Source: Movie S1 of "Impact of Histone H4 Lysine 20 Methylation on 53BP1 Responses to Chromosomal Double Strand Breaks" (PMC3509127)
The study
The authors use a focused multi-photon laser (780 nm, 25 mW average power, 5 s exposure) to make DNA damage, including double-strand breaks, in a tiny volume of the nucleus of living mouse embryonic fibroblasts. They then film fluorescently tagged DNA damage response proteins and fit their kinetics, in normal cells and in cells with altered histone methylation.

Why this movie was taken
It follows MDC1, a damage response protein acting upstream of 53BP1, in wild type fibroblasts. The grey signal is GFP-tagged MDC1 by widefield fluorescence; brighter means more tagged protein. One panel, one nucleus. The printed clock (min:sec) runs from -00:40 to 20:30; negative times are presumably before the laser pulse. The methods give frame intervals of 10 or 30 s. A white box is drawn on the nucleus; the paper does not explain it, but it probably marks the targeted or measured region. Scale bar 10 µm.

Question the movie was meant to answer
Does the distribution of GFP-MDC1 in the nucleus change after laser damage, and if so where and with what time course?

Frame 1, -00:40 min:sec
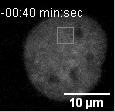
This fibroblast nucleus is at rest, before the laser pulse, with its MDC1 pool spread through the nucleoplasm and ready to be called on. MDC1 is a large scaffold protein. Other work shows that when a double-strand break forms, the kinase ATM phosphorylates histone H2AX in the flanking chromatin, and MDC1's BRCT domains bind that mark. Bound MDC1 helps retain more ATM, which spreads the mark, and recruits the ubiquitin ligase RNF8; RNF8 and RNF168 then modify the chromatin so that 53BP1 can bind, with help from methylated H4 lysine 20. Even without damage, MDC1 is not simply free: in human cells about two thirds of it is associated with chromatin through a separate repeat domain (PMC10319438). The experiment will damage a tiny volume of chromatin and ask whether, and how fast, GFP-MDC1 becomes concentrated there.

At this moment GFP-MDC1 fills the nucleus while the surrounding cytoplasm is nearly dark, as expected for a nuclear protein. Several compartments hold less of it, probably nucleoli, whose dense contents tend to exclude such proteins. The faint mottling elsewhere may reflect uneven chromatin but is close to the noise. One small, faint spot far from the box stands just above that noise and could be a minor pre-existing focus; nothing suggests large pre-existing damage. The box, probably the target, holds no focus, and its MDC1 level lies within the range of the rest of the nucleoplasm. That is the baseline for any later recruitment.

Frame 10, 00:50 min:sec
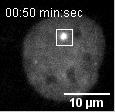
MDC1 is now loading onto the damaged chromatin. The pulse first leaves the target poorer in GFP-MDC1: at 00:00 its signal is about a fifth below the pre-pulse level while distant nucleoplasm is unchanged, most simply because the laser bleached the tag there. A trace of accumulation appears by 00:10, a clear small focus by 00:20, and the signal climbs steeply to 00:50, when the focus is about 1.3 µm wide. Its core reaches the display's ceiling from about 00:30, which hides further gain. Tens of seconds is too fast for new protein synthesis, and a signal that dips and then builds argues against laser-induced autofluorescence. Existing MDC1 is most likely moving in and being held, probably by phosphorylated H2AX. The rise may be paced by ATM making binding sites, but delivery could matter too, because MDC1 moves unusually slowly, at about 0.055 µm²/s in undamaged human nuclei (PMC11416226).

Distant nucleoplasm does not visibly dim, whereas nucleoplasm just outside the focus drops by roughly a tenth between 00:10 and 00:30, through bleaching, local draw-down or both. The small pre-existing spot far from the box stays much as it was.

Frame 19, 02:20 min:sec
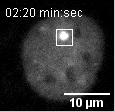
MDC1 keeps accumulating at the damaged chromatin, with no sign yet of release. The GFP-MDC1 focus widens steadily from roughly 1.3 to 1.9 µm while staying compact. Two processes could produce this. More MDC1 may be binding within the same volume, lifting the focus's dimmer rim to the display ceiling, or the binding platform may be growing outward. In human cells MDC1 does spread beyond a laser lesion, and a model in which activated ATM diffuses away and phosphorylates H2AX around it fits that spread (PMC11416226), so both are plausible. Because the core is saturated, apparent width cannot separate them or show whether loading is slowing.

The wider nucleoplasm remains well stocked and gains no comparable focus, so strong retention is confined to the targeted chromatin rather than being a nucleus-wide response. A faint patch emerges near the nuclear edge at about 01:50 to 02:10 and is still there at 02:20, while the older small spot holds steady. A slight shift of the nucleus through the focal plane could bring such a patch into view, so I would not call it new damage.

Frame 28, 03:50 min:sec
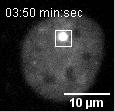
MDC1 is still accumulating at the damaged chromatin, but the focus is now expanding more slowly. It grows from about 1.9 to 2.1 µm across, against roughly 0.6 µm over the preceding 90 s, with no sign of net release. This fits a pool of binding sites approaching full occupancy, ATM's spreading of H2AX phosphorylation slowing as phosphatases oppose it, or a slower delivery of MDC1 from farther away. Clipping at the display ceiling means the slower widening is only a hint that loading itself is slowing.

The focus stays rounded and compact, so its MDC1 is probably held on local chromatin. Individual molecules may still exchange with the rest of the pool, as they do within about half a minute at laser lesions in human cells (PMC11416226), and that turnover would be invisible here. The nucleoplasm remains well stocked, but away from the focus it is now some 6 to 10% dimmer than before the pulse. Transfer of MDC1 to the focus and bleaching by repeated imaging could each explain that.

The patch near the nuclear edge persists at a similar strength, and the small pre-existing spot dips at about 03:00 and recovers. Neither builds up as the target does.

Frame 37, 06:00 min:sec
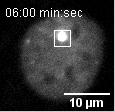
MDC1 loading at the damaged chromatin has slowed further but has not stopped. The focus widens only from about 2.1 to 2.3 µm by 06:00, with nearly half of that gain at the last time point, and its clipped core enlarges by about a fifth. Binding therefore still outpaces release slightly, either because a few sites remain to be filled or because H2AX phosphorylation is still creeping outward, though a small focal change at 06:00 could contribute. The focus has not shrunk or fragmented, so nothing suggests that the mark is being cleared. Most of the nucleoplasmic pool remains, although a supply limit is not excluded if distant MDC1 arrives slowly.

A new small spot appears at the nuclear edge from about 04:00, where nothing stood above the noise before, and is distinct by 06:00. It is a separate structure from the earlier patch, which lies about 4 µm away and is still visible. It could be MDC1 collecting at a minor, spontaneous break, but some probable nucleoli change in sharpness too, so a focal shift or slight nuclear rotation remains at least as likely. The older spot is fainter by 06:00 but still present.

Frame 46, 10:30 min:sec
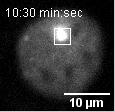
MDC1 is strongly held on the damaged chromatin more than ten minutes after the pulse, and still accumulating, so its binding platform, probably phosphorylated H2AX, is being maintained or enlarged. The saturated GFP-MDC1 focus widens from about 2.3 µm at 06:00 to 2.6 µm at 08:00 and 2.9 µm at 10:30, when it is slightly elongated toward the nearest nuclear border and has a hazier rim. Continued loading or further spreading of the mark would do this. However, from about 08:00 the nuclear border on the far side blurs to nearly twice its earlier width and the small edge spot softens, so the nucleus drifting out of focus may explain part of the widening.

The edge spot persists while keeping about 7.5 µm from the target as the nucleus shifts. It is therefore probably a real MDC1-bearing structure in the same nucleus, perhaps a minor spontaneous break. It strengthens until about 07:30, never builds as the target does, and looks fainter by 10:30, through blur or MDC1 loss. Nucleoplasm away from the focus is now roughly 12% dimmer than before the pulse. The focus holds at least about a tenth of the nuclear signal, so transfer to the focus could account for that, as could bleaching.

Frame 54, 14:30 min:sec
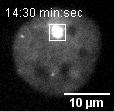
MDC1 stays firmly held at the damaged chromatin, with no net release evident by 14:30, so the binding platform is probably still being renewed as fast as phosphatases or chromatin turnover remove it. The nucleus comes back into sharper focus between 11:00 and 12:30, with its border and probable nucleoli crisper. The haze around the GFP-MDC1 focus then tightens, yet the bright focus remains about 2.6 by 3.1 µm. Blur therefore explains the hazy rim but not the whole gain, and some of the widening since 06:00 looks real. Slow spreading of phosphorylated H2AX, continued loading that lifts the rim to the display ceiling, or loosening of the damaged chromatin could each produce it.

The edge spot sharpens with the refocusing and keeps its distance from the target, so its earlier fading was mostly blur rather than MDC1 loss. Another small spot emerges between two probable nucleoli at about 12:30 to 13:00 and strengthens by 14:30. It lies about 6 µm from where the older spot was last seen, so it is a different structure: perhaps MDC1 at a minor spontaneous break, or a body entering the focal plane. The nucleoplasm away from the focus stays modestly dimmer than before the pulse, by about 13%, with most of the pool still present.

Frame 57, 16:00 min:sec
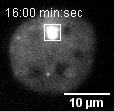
MDC1 remains held at the damaged chromatin, and the site now looks close to balance: the GFP-MDC1 focus measures about 2.7 by 3.2 µm at 16:00, barely more than before, with no net release evident. New binding probably offsets loss as phosphorylated H2AX is maintained, although the clipped core could hide slow gains or losses. Meanwhile the nucleus drifts about 1 µm, and the focus moves with it, keeping its place relative to the probable nucleoli. MDC1 is therefore anchored to a domain that travels with the nucleus. The box follows it, so it probably marks a tracked measurement region.

The two minor spots change in opposite directions. The edge spot fades by about a third, while the one between the probable nucleoli becomes rounder and more distinct. Both roughly keep their distance from the target, so a slight nuclear tilt could explain this, as could MDC1 loss at one minor break and gain at another. Tilt gains support because the nucleoplasm itself becomes uneven, brighter on the edge spot's side than on the opposite side, where the border blurs again. That unevenness means the size of the remaining pool can no longer be judged from its brightness.

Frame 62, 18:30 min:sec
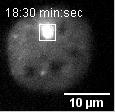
MDC1 is still held on the damaged chromatin at 18:30, with neither net release nor clear further spreading: the GFP-MDC1 focus remains about 2.8 by 3.3 µm. A plateau lasting several minutes strengthens the case for balance between binding and loss, with phosphorylated H2AX probably still maintained because some breaks are unrepaired, although the clipped core could hide gradual change. The focus keeps the slight elongation toward the nearest nuclear border that it already had, so the damaged domain shows no new deformation.

The nucleus drifts roughly another 1 µm, carrying the focus, both minor spots and the probable nucleoli together, so bound MDC1 stays anchored to chromatin. The two probable nucleoli flanking the middle spot are now about 5.5 µm apart, against 5.2 µm at 16:00, while the target sits slightly closer to one of them. With the border farthest from the edge spot still soft and the nucleoplasm dimmer on that side, a gradual tilt is the likeliest reason. The edge spot holds roughly steady to 17:30 and is slightly fainter by 18:30, so the fading seen before 16:00 has not continued at that pace. The spot between the probable nucleoli persists without clear net growth in this interval. The nucleoplasmic pool remains substantial.

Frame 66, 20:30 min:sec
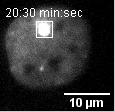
MDC1 remains concentrated at the damaged chromatin at 20:30, the end of the recording, with no net release evident. The GFP-MDC1 focus stays about 2.8 by 3.2 µm, compact and only slightly elongated, so the damaged domain neither disperses nor deforms further. Another micrometre or so of nuclear drift still carries the focus along with its surrounding chromatin.

The spot between the probable nucleoli is somewhat brighter than at 18:30, and roughly a third stronger than at 14:30, while the edge spot weakens further. Continuing tilt could raise one and lower the other, since the probable nucleoli also move farther apart, so slow MDC1 gain at one minor break and loss at another is possible but not shown. Neither approaches the target's recruitment.

Overall, the target dips at the pulse, MDC1 accumulates there within 10 to 20 s, loads steeply during the first minute, then the focus widens more slowly to a plateau at about 14 to 16 minutes. Sustained retention is consistent with phosphorylated H2AX being maintained around unrepaired breaks, though the movie shows neither directly. Clipping prevents a true plateau time being read by eye. A substantial nucleoplasmic pool remains but it dimmed by about an eighth before tilt made it uneven, so whether supply limited loading stays open.

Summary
MDC1 is a nuclear scaffold that becomes concentrated where chromatin is broken. Other work shows that ATM phosphorylates H2AX beside breaks, MDC1 binds that mark, and bound MDC1 retains ATM and recruits RNF8 and RNF168, preparing the chromatin for 53BP1. Before damage (-00:40), GFP-MDC1 fills the nucleoplasm, is sparser in probable nucleoli, and forms no focus at the target. At 00:00 the target dims by about a fifth, probably because the laser bleached its GFP. A trace of focus follows by 00:10, a clear one by 00:20, and loading is steep to 00:50, too fast for new synthesis, so the existing pool supplies it. The focus widens to about 1.9 µm at 02:20 and 2.1 µm by 03:50, slows to 2.3 µm at 06:00, then reaches about 2.7 by 3.2 µm by 16:00 and changes little to 20:30. MDC1 was probably retained because H2AX phosphorylation was maintained, though individual molecules may have kept exchanging. The focus travelled with the drifting nucleus, as expected for chromatin-bound protein. Nucleoplasm away from it dimmed by about 13% by 14:30, through transfer to the focus, bleaching or both.

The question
Yes: GFP-MDC1 redistributes from a nucleoplasmic pool into one strong focus at the targeted chromatin. The location is answered clearly: -00:40 shows no focus, 00:00 a local dip, 00:10 to 00:50 the onset, and 02:20 to 20:30 show it persisting. The time course is answered only partly. Recruitment begins within 10 to 20 s, is fastest in the first minute, and slows over minutes, with no net release evident by 20:30. This resembles MDC1 at laser lesions in human cells, with a half-time near 55 s and a maximum near 15 min (PMC11416226). In this paper's Movie S2, a 53BP1 fragment forms a focus only by about 02:00, consistent with MDC1 acting upstream, though in another cell. The core reaches the display ceiling from about 00:30, so half-time, true plateau and late loss need the raw intensities. One nucleus cannot show how typical this is.

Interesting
1. The focus keeps widening after the first minutes, by about 0.6-0.7 µm between 06:00 and 16:00, and most of that gain survives refocusing at 12:00. H2AX phosphorylation could be spreading, as MDC1 does around laser lesions in human cells (PMC11416226), or damaged chromatin could be loosening. Confidence is moderate that some widening is real and low about its cause, because clipping and defocus also widen it. Unsaturated confocal stacks with labelled histone, with and without ATM inhibition, would test this.

2. Small MDC1 spots appear after the pulse: one at the nuclear edge from about 04:00, strongest at 12:00 to 14:30 and then fading, and one between two probable nucleoli from about 12:30, brightening by roughly a third from 14:30 to 20:30. They may be minor spontaneous breaks or nuclear bodies entering focus. I am fairly sure they are real, but unsure of their identity. Tracking in three dimensions, then staining for γH2AX, 53BP1 and PML, would help.

3. Those two nucleoli appear to separate from about 4.7 to 5.6 µm while the target moves slightly closer to both, and the nucleoplasm becomes brighter on one side. Tilt is likeliest, but the nuclear interior could be deforming. Confidence is low. Imaging labelled nucleoli and lamina in three dimensions, in damaged and undamaged cells, would separate these.

